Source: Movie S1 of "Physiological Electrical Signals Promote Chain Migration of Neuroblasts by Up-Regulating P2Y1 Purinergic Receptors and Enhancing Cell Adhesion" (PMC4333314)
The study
The authors culture neurospheres from the subventricular zone (SVZ, a source of new neurons) of adult C57BL/6J mice, and a human neuroblastoma line, SH-SY5Y. They film cells with or without a small applied direct-current electric field and test how the field affects migration and cell-cell contact.

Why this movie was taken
It is the no-field control for a companion movie of neurospheres in a 10 mV/mm field. A mouse SVZ neurosphere is in a shallow electrotaxis chamber on a Matrigel-coated dish, without growth factors, at 37 °C. Cells settled for 1 h before the chamber was roofed. Single panel, greyscale transmitted-light images; no fluorescent marker is described for the live imaging. The methods give one image every 10 min and the text gives 5 h of migration, which fits the 32 frames. No clock or scale bar is visible in the supplied frames.

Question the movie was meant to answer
With no applied field, what do the cells of a neurosphere do over about 5 h, including their shape, any movement and its direction, and their contacts with each other?

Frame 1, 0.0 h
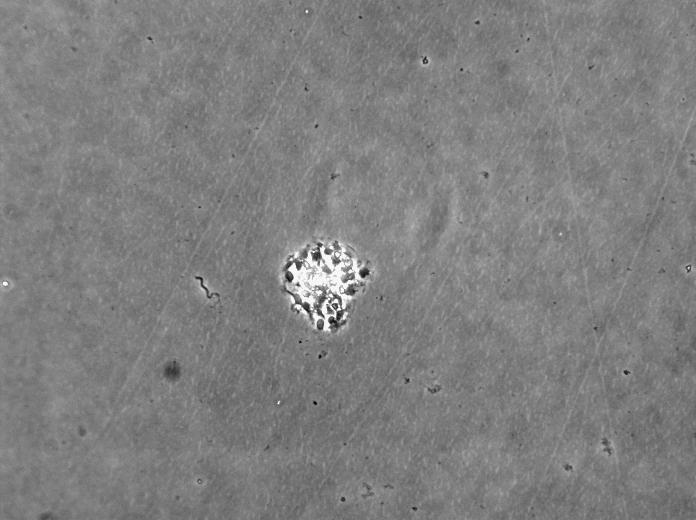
This neurosphere is a clonal or aggregated ball of cells from the adult mouse SVZ, normally a mix of stem-like cells, transit-amplifying progenitors and neuroblasts, though nothing here labels which is which. Cadherins and other adhesion molecules hold such cells together, and EGF and FGF2 usually keep them dividing. Without growth factors and on Matrigel, whose laminin engages integrins, cells in other neurosphere cultures tend to flatten, extend actin-driven leading processes and crawl outward, sometimes in chains as neuroblasts do on their way to the olfactory bulb. Migration therefore sets traction on the matrix against cell-cell adhesion. With no field applied, the movie asks what the cells do by themselves: whether they leave, whether they favour a direction, and whether they keep contact.

At the start the sphere is still cohesive but has probably begun to attach. Its middle is phase-bright, as expected of rounded, piled-up cells, while darker individual cell bodies line the rim, suggesting that these have begun to flatten onto the matrix. The outline is already uneven, with one cell bulging from a flank, an elongated cell lying along the edge and a tapered end. No cell has clearly detached and no long process reaches out, so the surrounding matrix is open for dispersal in any direction.

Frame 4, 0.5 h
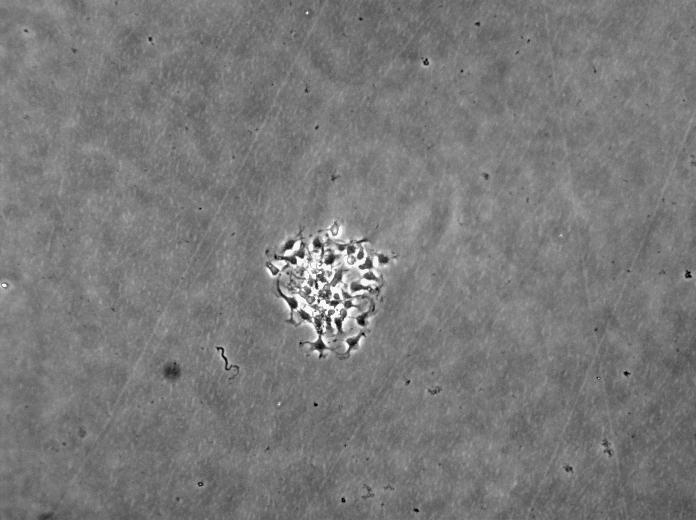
The sphere is collapsing outward into a flatter, looser sheet as its cells pull on the matrix, which confirms that it had attached. Within the first 10 min rim cells put out short, fine processes. Over the next 20 min their bodies move outward and gaps open between them, leaving the cluster roughly a third to a half wider. That is too fast for cell division, so the cells must be spreading and crawling, probably through actin-driven protrusion on integrin-bound laminin. The core loses much of its glare and individual cells become distinguishable, as expected when a pile thins.

The rim advances on all sides, with no clear common direction so far. Rounded cells have become spindle-shaped or multipolar: one at the lower edge is now star-shaped, with processes reaching sideways and back to the cluster. Other processes run along the rim, apparently from cell to cell. No cell has clearly broken free, so contacts seem to be stretching into thin bridges rather than being lost.

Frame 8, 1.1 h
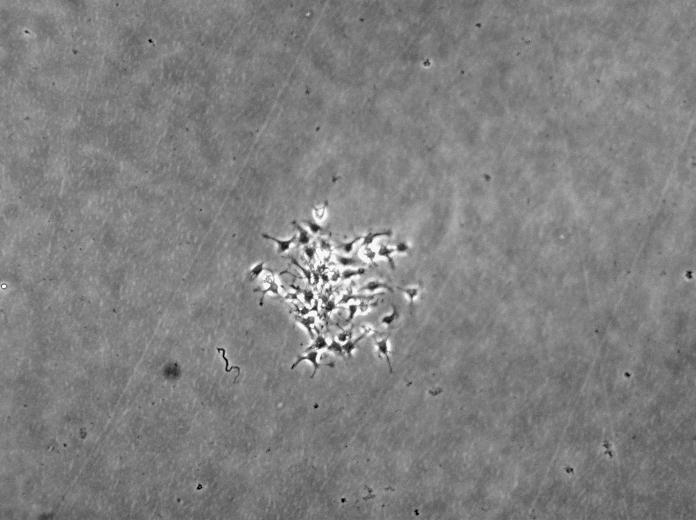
The sphere is now shifting from spreading to true dispersal, as traction on the matrix begins to overcome adhesion at the rim. By about 0.8 h a cell on the right flank has a gap behind its body. It keeps moving outward, perhaps still joined by a fine process, while two cells at the lower right are separated by clear matrix with no contact I can resolve. Other cells stay in small touching groups, so detachment is partial.

The rim has advanced on every side, but about half as far again on the right and lower right as on the left. Spread is therefore outward yet already uneven without a field; a lopsided sphere or patchy matrix could cause this. Many right-flank cells are spindle-shaped and point outward. Contact repulsion or simply open matrix could bias them this way; a repellent from the cluster is also possible. The crowded core feeds this outward flow and continues to loosen.

At the top, a cell rounds up by 0.6 h, then puts out short processes by 1.0–1.1 h without visibly dividing, probably a brief weakening of attachment.

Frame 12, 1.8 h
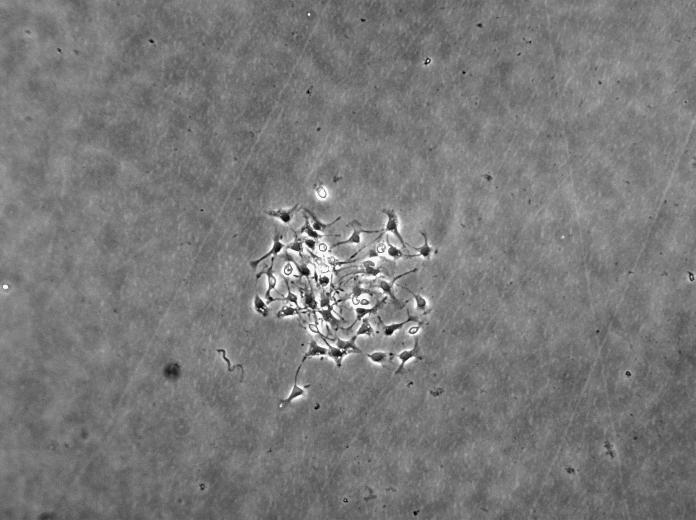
The cells are now thinning into an open network, linked by processes, more than they are widening the cluster. As the core empties, gaps open between its cells and bodies are joined by long, thin processes, most clearly on the right side. A sharper focus at 1.8 h exaggerates the rounded outlines.

The clearest migrant is the star-shaped lower cell. It becomes polarised around 1.3–1.5 h, then moves outward about two body lengths in 30 min, its trailing process stretching behind to the cluster. Its front probably pulls on the matrix while the rear adhesion releases slowly, so movement and contact coexist.

Other rim cells gain little ground: the right-flank cell noted earlier mostly slides along the rim, and left-flank cells bend and shift along the edge. Without a field, directions remain mixed. Cells turning as they touch neighbours could explain this, but so could random polarity changes.

The top cell rounds again by 1.5 h and drifts clear of the cluster, more likely poorly attached than crawling; no division is visible.

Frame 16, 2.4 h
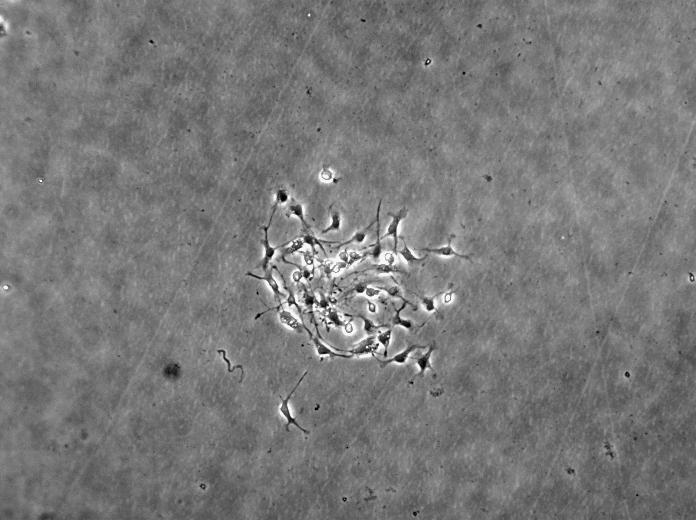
The cells keep loosening from one another, but unevenly: individuals break contacts and advance while much of the rim reorganises in place. The lower migrant slows after 2.1 h as its front splits into competing branches. By 2.4 h one dominates, turned to a new heading, and its trailing process ends short of the cluster, so the tether has let go. Either tension broke the adhesion or the cell withdrew it; the stall suggests that branch choice, as well as the tether, limits its progress.

Contact loss is reversible elsewhere. An upper-right cell separates from its neighbour by 1.9 h, then stretches into an outward-pointing spindle whose rear process seems to meet that neighbour again by 2.4 h. The lower-right pair moves outward while staying close.

Along the left and lower edges, long processes link bodies into an arc, perhaps using neighbours as a track. The right flank as a whole, not only its outermost cells, now reaches farther than the left, whose edge has gained almost nothing since 1.1 h. The linked arc may hold the left edge in, since its cells lie along the rim. Upper-left cells and the lower migrant advance other ways, so the cells share no single heading even though the spread is lopsided. The loose top cell stays round.

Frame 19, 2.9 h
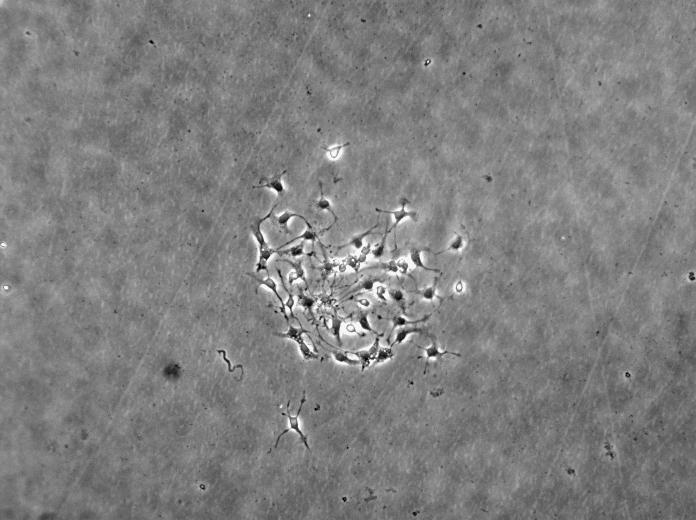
The cells continue to disperse by alternating bouts of crawling with multipolar pauses, so polarity without a field is short-lived. The lower migrant pulls its body up behind its leading process by 2.6 h, then nearly stops. By 2.9 h it carries four processes and no clear front, suggesting that competing protrusions cancel its traction.

The loose top cell does the opposite: it extends an outward process by 2.6 h, and its body follows for more than a body length before that process branches. This weakens my earlier reading of passive drift; it can crawl, even while still rounded.

An upper-left cell loses its link to a left-flank neighbour and moves outward, while the cell beside it turns back toward the cluster. The lower-right pair splits the same way: the outer cell becomes star-shaped as its partner rejoins the rim, where lower-edge cells bunch together. Net spread therefore remains outward in several directions, but individual paths and contacts are reversible.

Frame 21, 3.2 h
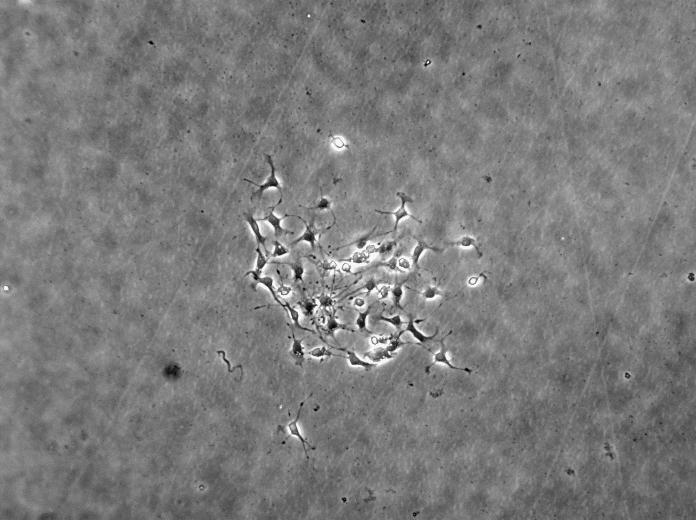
The multipolar pauses are now resolving: cells prune some processes and extend others, but choosing a new front doesn't always produce movement. The lower migrant withdraws its lower-left process, leaving a mainly bipolar shape, yet its body barely advances, so one outward and one inward process may still pull against each other. The lower-right star cell becomes a spindle with a thin process to the rim by 3.1 h, then sends a longer one outward by 3.2 h. Its split from the rim was therefore either brief or incomplete.

The upper-left cell likewise pushes out a long process while its rear one seems to regain contact with the cell behind. On the right flank, a round cell shifts outward by about a body length and extends a process outward, suggesting that it is not simply drifting, while the upper-right spindle stalls and swings its front to a new heading. The top cell loses its branched front and slows. Advances still point several ways, consistent with self-generated polarity without a shared cue.

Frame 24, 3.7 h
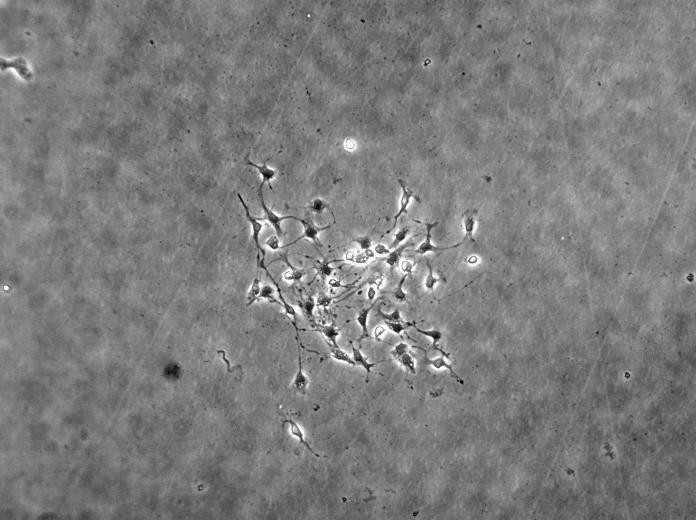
The cells now renew their polarity while staying tethered to the network. The clearest migrant is a lower-left rim cell: its body moves outward by more than a body length while its rear process stretches into a long, beaded thread still joined to the left arc. Its rear adhesion is probably slow to release, as in the first migrant. That lower migrant loses its inward process and becomes an outward-pointing spindle, yet hardly advances, so choosing a front is not enough for traction.

Contacts still form. The upper-right spindle turns and now seems joined to an inner neighbour, and the lower-right cells line up end to end, a possible short chain. A left-flank cell slides along the arc to a neighbour, supporting its use as a track.

The right-flank round cell moves outward, loses its process, then slips back, so it is probably poorly attached rather than crawling as I suggested. The top cell also rounds fully. Headings remain mixed without a field.

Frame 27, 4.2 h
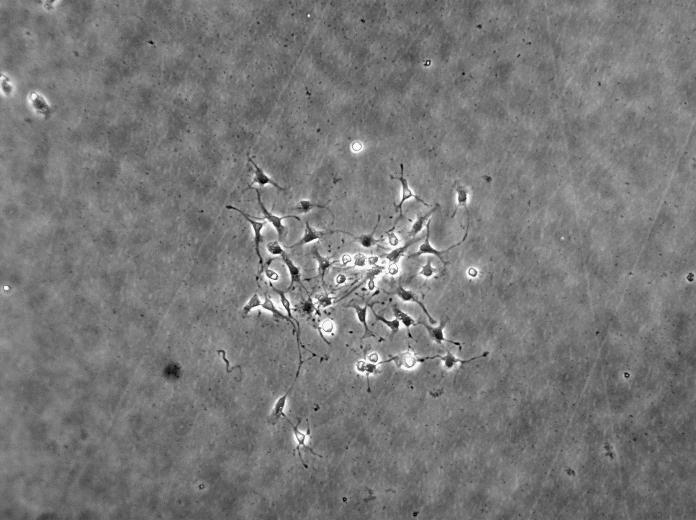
The network is now stretching and re-linking as some cells advance, while others lose their spread shape. The lower-left migrant moves outward by about another body length, still trailing its thread to the left arc, and its front now appears to reach the first lower migrant. That cell, which I described as an outward spindle, has gone multipolar again and barely moved, so a stalled cell may become a contact point for the next.

At the upper right, an outer cell also travels more than a body length while its long process stays joined to its neighbour. The lower-right cells spread into a linked row, whose outermost cell swings its process to a new outward heading.

A lower-left spindle abruptly rounds by 4.2 h, as do cells in that row, opening a gap in the lower edge. Weakened adhesion or contraction is likely; mitotic rounding is possible, but no division is visible. Cells entering from beyond the upper left, probably from another sphere, head toward this one, so headings remain mixed.

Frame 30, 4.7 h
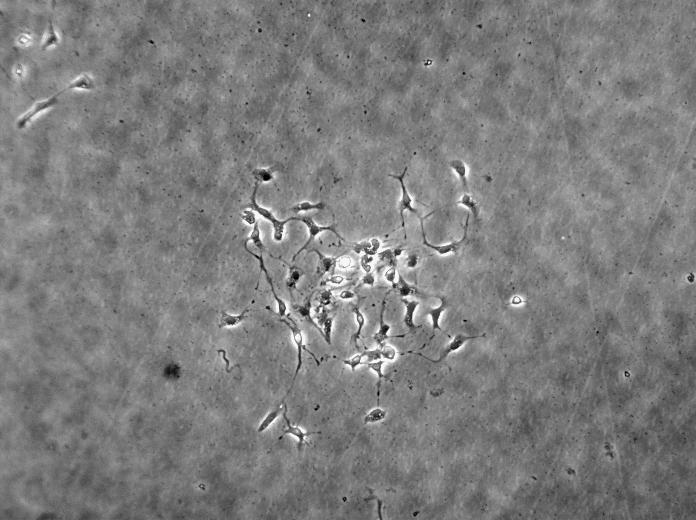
The dispersing cells keep advancing in bouts, and one has probably divided. The lower-left cell that was rounded at 4.2 h becomes two touching round cells by 4.4 h, then flattens into the cluster, so I now favour mitotic rounding over the weakened adhesion I suggested. In the core, a large cell has rounded up by 4.7 h.

Between 4.5 and 4.7 h every part of the network rearranges about as much as it usually does over three images, so this step is probably longer than labelled and its speeds are uncertain. A cell leaves the lower row and ends two to three body lengths outward of its 4.2 h position, trailing a straight thread, again suggesting that the rear releases late. A left-flank cell also leaves the arc, moving outward by more than a body length on a long beaded thread. The lower-left migrant instead loses its own tether by about 4.5 h and realigns as a spindle beside the first migrant, while an arc cell slides down and reaches toward both. At the upper right, an inner cell apparently moves onto the outer cell's long process, making a short chain.

The loose top cell is gone by 4.7 h, probably having detached. Cells from beyond the upper left form a linked pair, so contact-making continues, and individual headings still show no shared direction.

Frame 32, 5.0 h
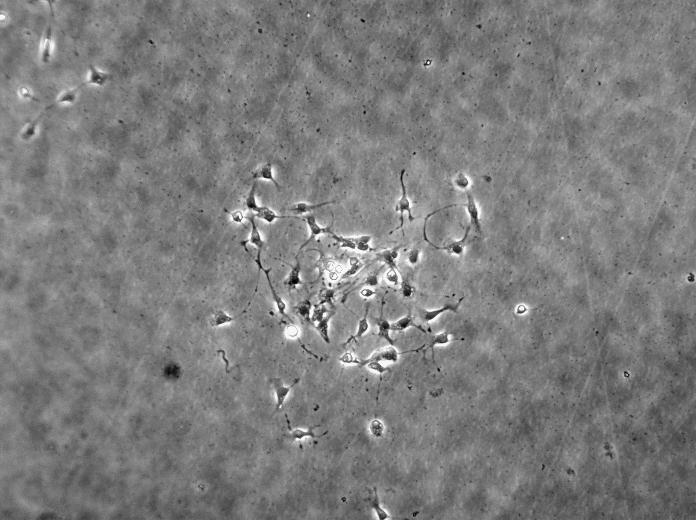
The network is now remodelling more than it is expanding, as several outer cells reverse or pause. In the core, the large cell that rounded by 4.7 h is replaced by two smaller touching round bodies between 4.8 and 5.0 h, probably a second division, although crowding leaves this less certain than the first. The arc cell that reached toward the lower migrants loses its long process and rounds fully. Mitotic rounding or contraction would both fit, but it does not visibly divide. The lower-left migrant moves back toward the cluster by about a body length, so motion is not simply repulsion from the sphere. The cell that left the lower row slows and rounds, its old thread now apparently ending short of it.

A lower-right cell also retracts its outward process and pulls back while its neighbour extends outward. The left-flank cell creeps farther out, its thread still reaching back toward the arc. At the upper right, curved processes now join two cells in a ring, probably through reversible adhesion. The linked "pair" beyond the upper left resolves into three bodies in a chain, so I probably undercounted it. Another cell enters from beyond the lower edge, its process pointing toward this sphere.

After 5 h without a field, this sphere's cells have dispersed outward, farther on the right than on the left, with intermittent, mixed individual headings and contacts that repeatedly break and re-form.

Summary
The system is a balance between traction on the matrix and adhesion among SVZ-derived cells. At 0.0 h the sphere was compact. By 0.5 h it had flattened as rim cells extended processes and crawled, probably through actin-driven protrusion and integrin-laminin binding. By 1.8 h the cluster was about twice its starting width and its cells formed an open network joined by thin processes. Spread continued more slowly and nearly levelled off after about 3.5 h, while individual cells alternated between crawling and multipolar pauses. The first lower migrant advanced around 1.5–1.8 h, lost its tether by 2.4 h and stalled with four processes at 2.9 h. A second migrant followed at 3.7–4.2 h, trailing a long thread, then turned back by 5.0 h. Some cells rounded late; one probably divided around 4.4 h and another, in the core, by 5.0 h. By 5.0 h the cluster was roughly three times its starting width, still with a partly linked core. Images may be missing between 4.5 and 4.7 h, so speeds there are uncertain. Which cells were neuroblasts cannot be told without markers.

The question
Without a field, the cells changed from rounded and packed to spindle-shaped or multipolar, and dispersed outward on all sides, though unevenly. The right flank advanced most, while the left edge hardly gained between 1.1 and 3.9 h, so the cluster's centre shifted by about a third of its starting width toward the right. Individual headings stayed mixed: cells paused, turned and sometimes moved back. Unstimulated neural precursors from the same adult mouse region also migrate without direction (PMC4413998). Contacts stretched, broke and re-formed: the lower migrant was tethered at 1.8 h and free at 2.9 h, while linked cells persisted at 4.2 and 5.0 h. The movie answers shape and contact clearly for this sphere. It answers direction only partly, because it shows one sphere, its spread was lopsided and single cells were not tracked throughout. A similar centre shift in a sphere under a field would not by itself prove guidance. The movie cannot show the effect of a field.

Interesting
1. Cells stalled when several processes competed, as in the lower migrant at 2.9 h, but it also stalled as a spindle at 3.7 h. Multipolar neurons in developing cortex likewise extend and retract processes and move erratically (PMC4231986). Polarity may be necessary but not sufficient for traction. The stalls are clear; the cause is uncertain. Traction-force imaging with actin and centrosome reporters could test it.

2. Trailing processes outlasted body movement (1.8 and 4.2 h), and cells seemed to slide along the left arc or along neighbours' processes. Slow rear release might leave tracks for followers, and the linked arc might also hold back the left edge. Tethering is fairly certain; guidance and restraint are not. Cutting processes by laser, or labelling cells sparsely and blocking cadherins, would test whether followers lose their path or the left edge springs outward.

3. Some cells rounded late. One rounded at 4.2 h became two by 4.4 h, and a large round core cell became two smaller bodies between 4.8 and 5.0 h. Progenitors may complete division after growth-factor withdrawal, while other rounding could be contraction, detachment or death. Division is probable for the first cell, likely but less certain for the second, and unresolved for the rest. A histone reporter, phospho-histone H3 and a death dye, with faster imaging, would separate these.

